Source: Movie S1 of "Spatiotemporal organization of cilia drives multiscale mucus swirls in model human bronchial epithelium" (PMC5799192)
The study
The authors grow human bronchial epithelium at an air-liquid interface, from biopsies of control, asthma and COPD subjects or as commercial cultures. They measure how much of the surface carries beating cilia, how fast and in which direction the cilia beat, and how surface fluid moves.

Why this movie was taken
It is a close view of beating cilia, used for maps of beat frequency and beat direction. It is transmitted-light (bright-field) microscopy with no fluorescent marker, in a single panel. The immobile background has been removed; the methods describe subtracting each pixel's average intensity over time, so static parts appear flat grey and moving objects appear as dark and bright texture. The related figure appears to come from a mild asthma culture with mucus present, but the paper does not say this explicitly for this field. Playback is slowed 5 times. The general protocol is 250 frames per second at 37 °C; the rate for this file is not stated. Scale bar 20 µm.

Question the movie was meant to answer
Where in the field are cilia beating, and how are the beat directions of different ciliated cells arranged relative to one another?

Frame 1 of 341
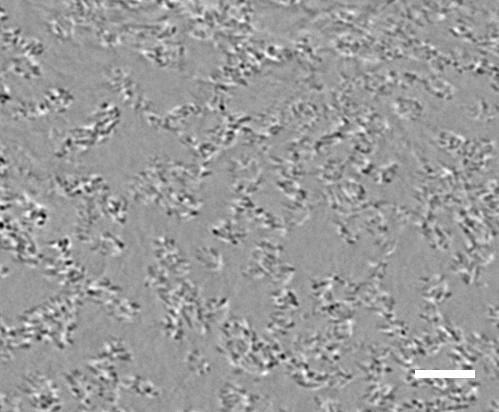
This is a living human bronchial epithelium seen from its air-facing surface, where multiciliated cells share the sheet with secretory and other non-ciliated cells. In such epithelia each multiciliated cell carries a few hundred motile cilia, roughly 6-7 µm long, which axonemal dyneins bend using ATP, typically at around ten beats per second at 37 °C. The power stroke pushes fluid and mucus one way, and the recovery stroke returns the cilium closer to the surface. Basal body orientation sets each cell's stroke direction, so long-range transport requires neighbouring cells to agree as well as beat.

Because the static background has been subtracted, the textured patches mark cilia displaced from their average position, meaning active tufts. They are scattered across the whole field, as islands about the size of one or a few cells and as longer chains of adjoining cells. Between them lie quiet areas, some 20 µm or more across, probably the apices of non-ciliated cells, although immobile cilia would be erased too. Ciliation is therefore widespread but discontinuous. Within some tufts, short streaks lie nearly parallel, and their angle differs between tufts, hinting at local alignment with differing beat axes. One frame cannot establish stroke direction or frequency; the following frames must test that.

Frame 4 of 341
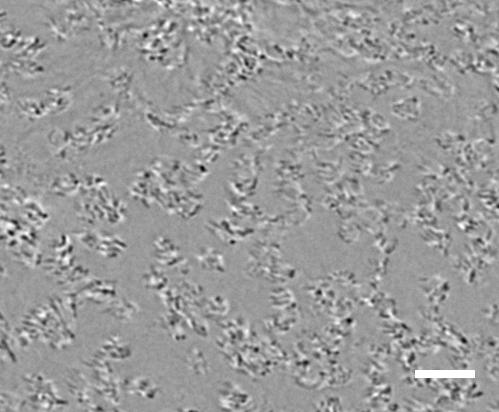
The cilia are sweeping through part of a beat while the cells that bear them stay put. The tufts keep their positions, but the pattern inside them is largely redrawn over three frame intervals, about 12 ms if this file was recorded at 250 frames per second. That is roughly an eighth of a typical 10 Hz cycle, so dynein-driven bending, rather than cell movement, fits this speed. In the large tuft toward the lower left, compact spots give way to parallel streaks several micrometres long, probably as cilia or small bundles lean over and are seen lengthwise rather than nearly end-on.

Tufts are not in step: one near the upper edge gains contrast while the elongated tuft below and to its left fades, suggesting different beat phases. The lower-left streaks are steep, whereas those of the adjoining tuft lie almost crosswise, strengthening the hint of different beat axes. Power and recovery strokes cannot yet be separated. The quiet areas remain quiet.

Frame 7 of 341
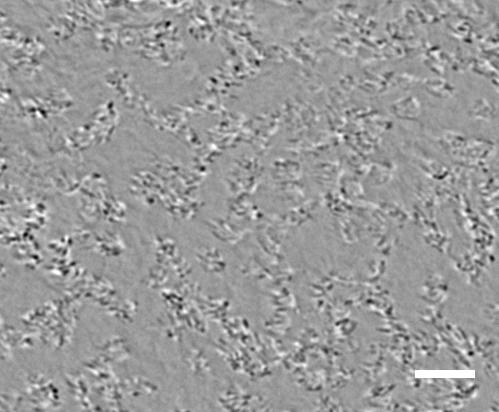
The cilia carry on through their cycle, and the lower-left tuft has left the posture it showed last time. Its long, steep streaks persist briefly, then break into shorter streaks and compact spots, as expected if the cilia swing from a flatter, lengthwise view to one nearer end-on. The crosswise streaks of the adjoining tuft break up too, while its far end, away from that tuft, becomes more strongly textured. This could be bending activity passing along neighbouring cilia, but three frame intervals cannot establish a metachronal wave.

The tuft near the upper edge now weakens again, while the elongated upper-left tuft stays faint apart from a dark spot gathering at its tip. They are still not in step, as different beat phases would give, though unequal frequencies would also fit. Changing streak angles within a tuft mean a single posture is weak evidence for beat axis, so my earlier axis comparison remains tentative. The quiet areas show only faint ripples, with no cilia-like texture.

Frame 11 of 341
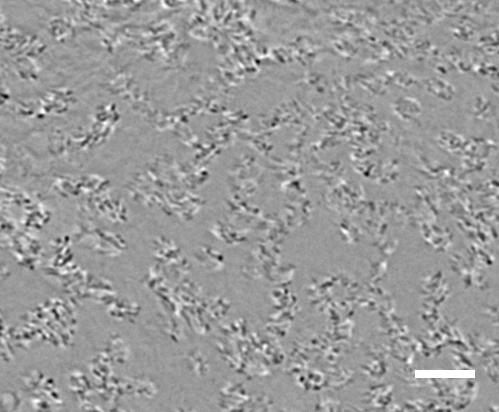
The cilia of several neighbouring cells now swing into a flatter posture and briefly hold similar orientations. Over four frame intervals, about 16 ms at 250 frames per second, the small isolated tuft left of centre turns from compact spots into long parallel streaks. Most of that change comes early, and the streaks then keep nearly the same angle. Its cilia probably lean over quickly and then move more slowly, or pass through a turning point; stroke type remains unresolved.

The elongated tuft above forms streaks tilted the opposite way, while the darker tuft beside the small one goes from spots to steep streaks only at the end. Streaks lasting several frames are better evidence than a single posture for differing local orientations, though a full beat is still needed to establish axes. The faint ripples in the quiet areas come and go from frame to frame without fading overall. They look unlike cilia and could be vibration or motion of the fluid layer.

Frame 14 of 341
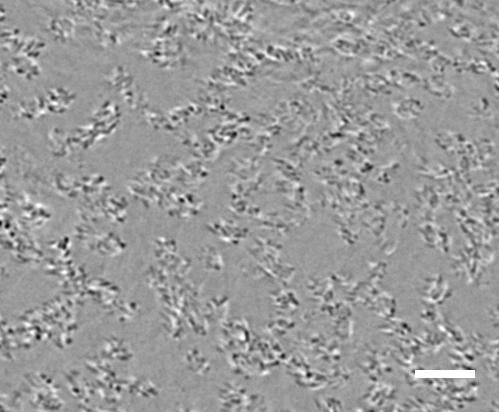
The cilia of the small isolated tuft left of centre now leave the posture they had held. Their long parallel streaks shorten, then give way to compact spots and small arcs within three frame intervals, about 12 ms at 250 frames per second. The shafts are probably swinging back toward an end-on view, so the lengthwise posture is only a brief part of the beat.

In the darker tuft beside it, a steep streak narrows, curves and then collapses into dark spots. That curve probably shows a cilium or small bundle bending along its length, as expected if dynein-driven sliding is being converted into a bend rather than the cilium tilting as a rigid rod. The elongated upper-left tuft instead sharpens into parallel oblique streaks, so neighbouring cells still are not in step.

A first full beat is now complete: the large lower-left tuft, the inner part of the chain beside it and the small dark tuft again closely resemble their postures at frame 1, 13 intervals earlier. That is about 52 ms, or 19 Hz at 250 frames per second, so three frames cover nearly a quarter of a beat. Power-stroke direction stays open. The active patches stay in place, and the quiet areas gain no cilia-like texture.

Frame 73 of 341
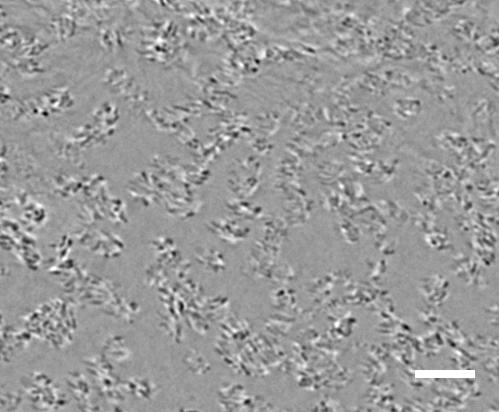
The ciliated cells keep beating in the same places, and the fluid layer above them is now seen to move. About ten dark specks, up to 2 µm wide and probably debris or mucus fragments, drift across the gaps over these 59 frame intervals. All go the same way, toward the field's left edge and slightly upward, at about 60 µm/s, near the 55 µm/s mean reported for mature bronchial cultures (PMC12832454). The tufts stay put, so this is surface transport rather than movement of the sheet.

The beat keeps its period of about 13 frames in most tufts, or 19 Hz, though the outer end of the narrow chain beside the large lower-left tuft takes 14-15 frames. This is faster than the roughly 10 Hz of human nasal cilia at 37 °C (PMC7545929). A weak whole-field flicker fits 50 Hz mains lighting recorded at 250 frames per second, which supports that rate.

The large tuft forms streaks twice within this cycle, perhaps during the outward and return sweeps. The elongated tuft to its right repeatedly forms steep streaks, which strengthens the case for persistent local orientation. Which sweep is the power stroke remains unresolved.

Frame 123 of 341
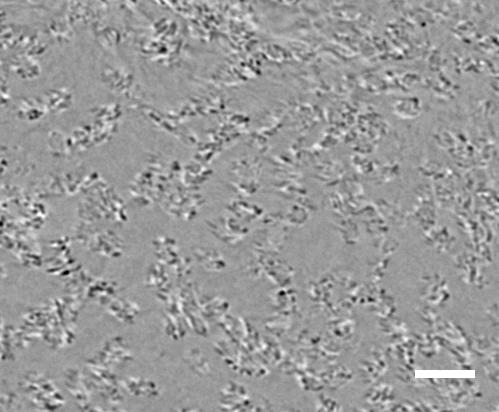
The ciliated cells keep beating steadily at their own sites, and the specks above them keep drifting one way at about 60 µm/s: the map of active tufts and quiet areas is unchanged after about four more beats, so the gaps are not cells that merely pause between beats. A speck advances only about 3 µm per beat, so transport builds from many small steps.

The large lower-left tuft and the inner end of the narrow chain return to nearly the same posture after 13 frames, so these cells share a similar rate. Fluid coupling could do this, but so could similar intrinsic rates. The outer end of the chain takes about 15 frames, and the right half of the elongated tuft only 11, so adjoining cells are not locked to one rhythm.

The elongated tuft tends to show long, steep streaks twice per beat, about five or six frames apart. Probably the outward and return sweeps pass through similar orientations, which supports a fixed local beat axis. The chain's streaks lie flatter and close to the drift direction, so the steep tuft is tilted away from the transport direction. Power-stroke direction remains unresolved.

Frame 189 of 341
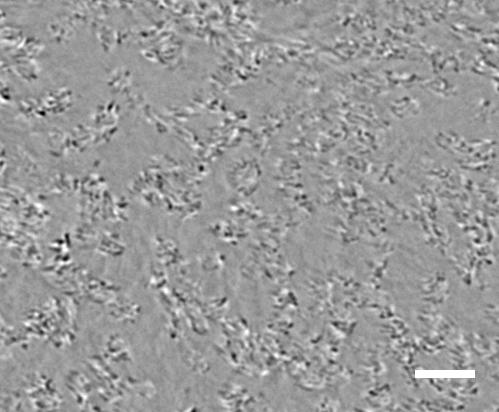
The epithelium is in a steady state: after about five more beats, the same cells are active, the same gaps lack cilia-like texture, and many tufts still return to nearly the same posture every 13 frames or so. About a dozen specks drift over the surface at roughly 64 µm/s, all in the earlier direction, so transport is as steady as the beat.

The beat may be uneven in time. At the inner end of the narrow lower-left chain, cilia darken somewhat more slowly than they fade, but the difference is only a frame or two and the outer end does not share it, so it is weak evidence for unequal sweep speeds. The small dark tuft above the chain shows its steep streak more than once per beat but looks different after each pass, consistent with distinct outward and return shapes along one axis.

Faint ripples still cross the gaps. They rise and fall together in widely separated gaps at rates unrelated to the beat, about 47 and 117 Hz at 250 frames per second, so they are vibration of the preparation or microscope rather than fluid rocked by cilia. Power-stroke direction remains unresolved.

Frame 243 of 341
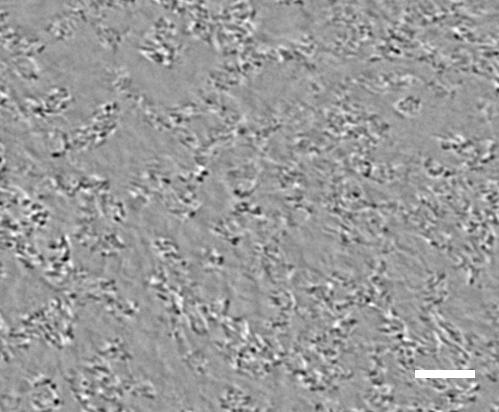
The epithelium holds its steady beat. After four more cycles, the same cells are active, and the gaps still lack cilia-like texture. The small dark tuft and the inner end of the narrow lower-left chain each repeat after about 13 frames and keep nearly the same phase offset, so their rates are closely matched; fluid coupling or similar intrinsic rates could explain that. The outer end of the chain, at about 15 frames, slips nearly half a cycle behind the inner end. The elongated tuft repeats after 11 to 12 frames, so it runs faster.

Above the scale bar, cilia lie in long, oblique, parallel streaks, as they did one beat earlier, along an axis close to the drift direction, although streaks do not reveal which sweep is the power stroke.

More specks cross the field, all in the same direction at about 64 µm/s. One drifts through a gap and over the end of the elongated upper-left tuft with little change in speed, so it probably rides in the layer above the cilia rather than being batted by single tufts. The faint ripples shared by separate gaps remain vibration, distinct from this drift.

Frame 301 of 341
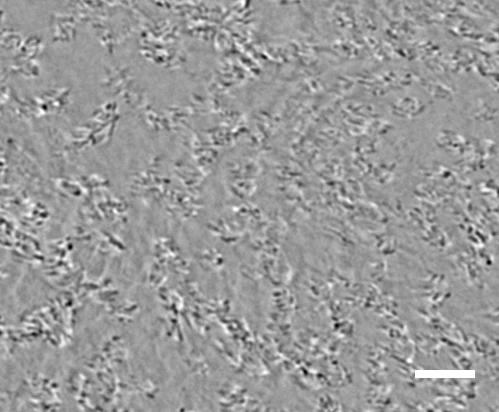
The epithelium remains in its steady state: after roughly four and a half more beats, active tufts and quiet gaps occupy the same places, with no sign of cells starting or stopping. The small dark tuft, the inner end of the narrow lower-left chain and the tuft just above them, with its single dark oblique streak, again return close to their starting postures after 13 frames; the chain's outer end takes a frame or two longer.

The right half of the elongated tuft to their right repeats after only 11 frames and has already moved on to thin steep streaks when its neighbours complete their beat. It beats some 15-20% faster, as it has throughout, so any fluid coupling between them seems too weak to lock their rates.

The elongated upper-left tuft again lays its cilia in the oblique orientation seen near the start, so local alignment probably reflects stable basal body orientation. This tuft is an exception: its axis leans away from the one that most tufts share. Specks still drift along the shared axis, all the same way at about 63 µm/s, so mixed rates and a few misaligned cells do not stop coherent transport here. Power-stroke direction remains unresolved.

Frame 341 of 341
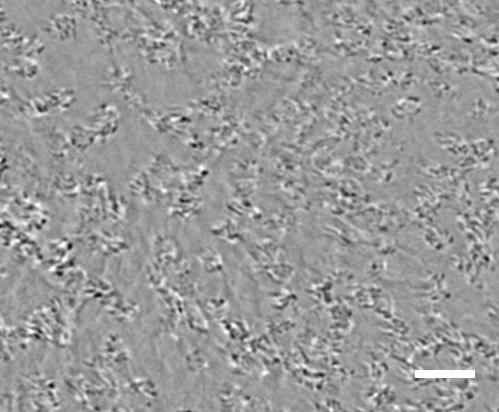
The epithelium ends the recording in the same steady state: about three more beats pass without any visible tuft starting, stopping or moving, so the cilia pattern reflects which cells are ciliated and active rather than a passing burst. The inner end of the narrow lower-left chain and the small dark tuft again come close to their starting postures after 13 frames. A few specks still drift the same way at about 60 µm/s, one leaving over the left edge of the field.

In the large lower-left tuft, cilia go from fine spots to long, curved streaks that fan out, flatter at one end and steeper toward the other. Local orientation therefore probably turns gradually across adjoining cells, as would happen if basal bodies were only partly aligned.

Overall, beating is widespread but patchy, with similar local rates and different phases. Most tufts sweep along a shared, gently tilted axis, and a minority, including the small dark tuft and the elongated ones, depart from it. The drift runs along that shared axis, so net transport probably sums the strokes of the aligned majority, although individual power strokes were not resolved.

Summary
Multiciliated cells in this bronchial sheet beat throughout the recording, 341 frames or about 1.4 s at 250 frames per second, a rate supported by a weak flicker matching 50 Hz mains lighting. In motile cilia generally, dyneins use ATP to bend the axoneme, and basal body orientation sets stroke direction. Here, active tufts form islands and chains that stay in place, separated by gaps without cilia-like texture.

Frames 1-14 (0-52 ms) show cilia moving between spot-like and streak-like postures, out of step between tufts, and several tufts complete one beat in 13 frames. Most of the active area beats at 16-22 Hz, with a median of 19.5 Hz, and this persists to frame 341 (1.36 s). Above the cilia, dark specks 1-2 µm wide drift steadily across the field, clearest from about frame 20 (0.08 s) onward. All 69 that could be followed moved toward the left edge and slightly upward, at about 63 µm/s, or some 3 µm per beat. Net surface transport is therefore visible and steady, though whether the specks lie in mucus or thinner fluid is not shown. The faint ripples in the gaps are vibration, not flow.

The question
The movie answers most of this. Cilia beat in patchy tufts and chains across the whole field, with the same gaps at frames 1, 73, 243 and 341. Non-ciliated cells probably occupy those gaps, though background subtraction would also erase immobile cilia.

Beat axes share a preferred orientation. Judged from the streaks that moving cilia trace over time, a method used on similar cultures (PMC7242329), about 95% of 12 µm blocks with active cilia lie within 45° of one gently tilted axis, and about 80% within 30°. The static gaps show a weaker bias the same way, so this may slightly overstate alignment. A minority depart: the small dark tuft, the elongated upper-left and lower-left tufts, and one end of the large lower-left tuft, where streaks fan out at frame 341. The specks independently drift within about 10° of the shared axis. Axis is not direction: single power strokes were not resolved, but one-way drift makes it likely that most push the same way.

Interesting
First, transport is uniform although ciliation is patchy and beats are out of phase. One speck crosses a gap, passes over a tuft and enters the next gap (frames 143-317) with little change in speed. A cohesive or viscous layer averaging many tufts could explain this. Confidence in the drift is high and in its cause moderate; beads at several heights, before and after washing off mucus, would test it.

Second, neighbouring cells run at different rates. The right half of the elongated lower-left tuft repeats after 11 frames throughout, the large tuft and the inner end of the narrow chain after 13, and the chain's outer end after 14-15. Fluid coupling therefore seems too weak to lock them. I am fairly confident; varying fluid viscosity would test it.

Third, the kymographed tuft at the field's edge gains some 15-20% in contrast from around frames 60-100 (0.24-0.4 s), while the field as a whole does not and its own period stays near 12 frames. Its cilia may become better synchronised or change amplitude. Confidence is low, because a local focus change or shifting mucus could do this; longer recordings at several focal depths would help.

